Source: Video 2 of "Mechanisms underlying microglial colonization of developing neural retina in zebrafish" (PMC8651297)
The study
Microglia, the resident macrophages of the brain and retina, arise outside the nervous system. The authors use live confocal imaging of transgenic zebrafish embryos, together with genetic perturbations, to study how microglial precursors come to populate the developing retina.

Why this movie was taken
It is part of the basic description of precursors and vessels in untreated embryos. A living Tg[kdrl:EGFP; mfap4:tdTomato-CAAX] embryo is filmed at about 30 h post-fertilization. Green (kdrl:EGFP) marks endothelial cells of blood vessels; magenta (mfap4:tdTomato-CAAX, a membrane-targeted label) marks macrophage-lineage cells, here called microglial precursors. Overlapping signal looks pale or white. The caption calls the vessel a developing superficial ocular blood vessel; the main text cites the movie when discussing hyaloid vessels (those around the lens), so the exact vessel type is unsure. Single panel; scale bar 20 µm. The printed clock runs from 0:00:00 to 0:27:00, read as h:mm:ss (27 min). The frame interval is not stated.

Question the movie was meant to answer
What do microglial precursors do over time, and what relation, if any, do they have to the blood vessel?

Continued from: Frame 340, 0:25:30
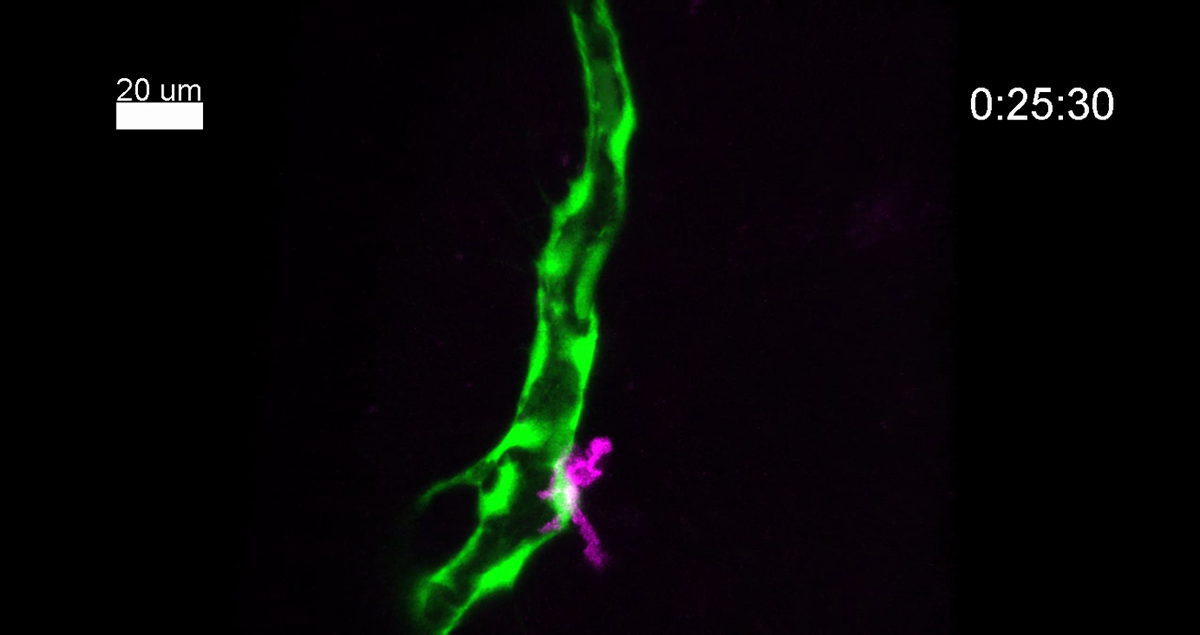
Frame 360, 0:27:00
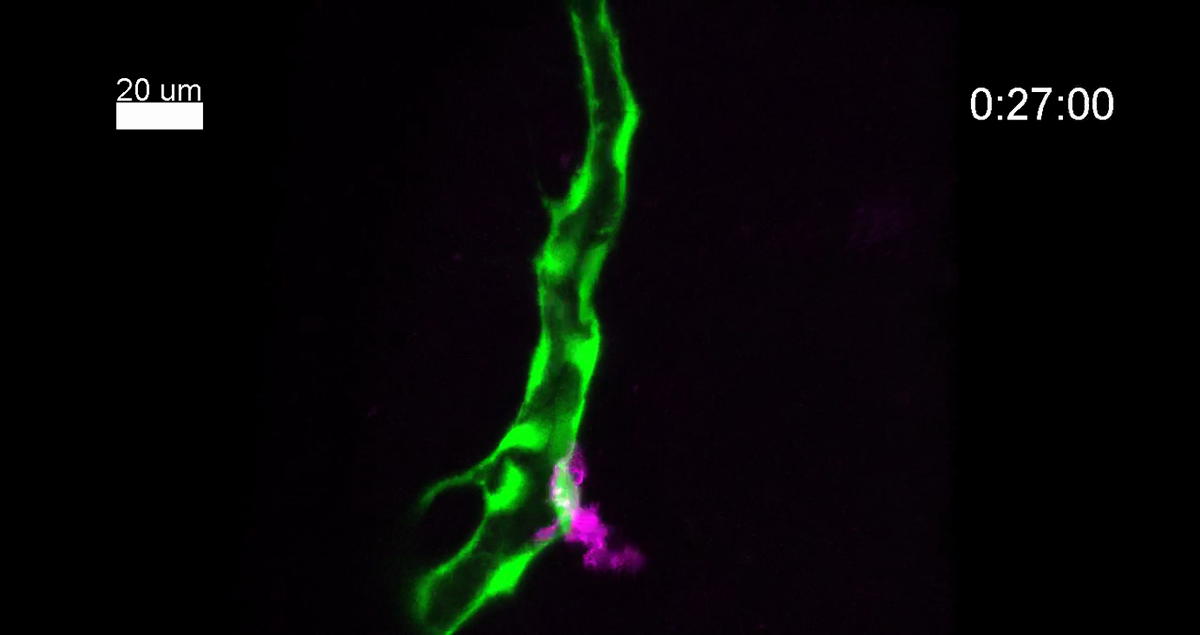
The microglial precursor has shifted its effort to the front arm while keeping its foothold at the bend. First the rear arm collapsed toward the wall and the thin front arm widened into a ruffled sheet about 10 µm across. About 90 s later the sheet had condensed into a strongly mfap4-labelled mass at the wall, with a lobed process ending about 18 µm from the bend instead of 12. Membrane recovered from the rear arm probably fed this outgrowth through branched actin, before contraction narrowed it.

Overlap with kdrl:EGFP still covers the thick endothelial body, brightest along parts of its outline, so the cell remains closely apposed there. One spike over the core has withdrawn and another persists. The second precursor is no longer visible.

Over these 27 min, the precursor probed repeatedly, travelled along the vessel and never visibly lost contact. This supports the vessel as a crawling substrate, probably on its outer surface. The movie ends before showing whether this arm leads to departure, and one untreated cell cannot show that it needs the vessel.

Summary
A microglial precursor crawls by pushing out actin-driven membrane, gripping a surface and contracting its rear. Those mechanisms are known from other macrophages; this movie shows only the shape changes. From 0:00 to about 0:06 the precursor, already on the vessel, probed outward, reaching about 22 µm from the wall at 0:04:31. It withdrew that arm by about 0:09 and gathered itself over the vessel, its lobes extending and retracting along both walls while both ends crept about 6 to 7 µm toward the branched end by 0:10:32. From about 0:13:32 it clearly travelled: it released the far wall, stretched along the near wall (0:15:03), then drew in its rear (0:16:33 to 0:21:40). Its centre moved about 20 µm in the 6 min from 0:13:32, roughly 3 µm/min. It then held at a thick endothelial cell at the bend and probed outward again, with an arm reaching about 18 µm at 0:27:00.

Meanwhile an endothelial cell in the near wall divided. A chromosome plate crossed it from about 0:02, split by 0:06:01, and furrowing began at 0:07:31; only a thin bridge joined the daughters at 0:09:02 to 0:10:32. They then flattened, and the core beside them widened from about 7 to 11 µm by 0:19:33. The cell at the bend is one of these daughters. A probable second precursor appeared from about 0:21 to 0:24 without visible vessel contact.

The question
The movie answers partly. The precursor is dynamic, alternating probing with travel, and stays closely apposed to the vessel in every frame shown (for example 0:00:00, 0:07:31, 0:13:32, 0:20:59, 0:27:00). Frames from 0:13:32 to 0:21:40 show it moving along the wall, beyond what drift explains. Membrane outside the wall at 0:04:31, 0:18:03 and 0:27:00 favours crawling on the outer surface, but a flattened view cannot exclude a partly luminal position earlier. The substrate is itself active, since the wall it crawls along contains a cell that has just divided. The movie does not show arrival at the vessel, departure from it, or entry into the retina. One untreated cell cannot show that the vessel is required or supplies guidance cues.

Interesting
1. The precursor passes along one newborn endothelial daughter and from about 0:21:40 keeps strong marker overlap on the other, at the bend. The division and the hold are clear; a link is uncertain. Rounding and respreading might change adhesion or matrix there, or the bend might simply be an obstacle. Many precursors could be mapped against bends and marked endothelial divisions, and endothelial division blocked, to separate these.

2. Outward arms are mostly withdrawn, whereas lobes along the wall lead to travel, so adhesion to endothelium or its matrix may select the winning protrusion. Confidence is moderate, from one cell. Live actin and integrin-adhesion reporters, faster volumetric imaging, and macrophage-specific integrin disruption would test it.

3. Several endothelial projections become shorter or fainter, while the side branch, pointed at first, looks arched by 0:13:32 around a dark space. This could be pruning alongside loop formation: superficial eye vessels do join by sprouts with long filopodia [PMC4406013]. Confidence is low, because drift and depth shifts could mimic both. Another eye vessel at 32 to 48 h prunes normally when macrophage development is blocked [PMC3795766], so precursors need not take part. Longer volumetric imaging with a junction marker and a lumen tracer, with and without macrophages, would test it here.

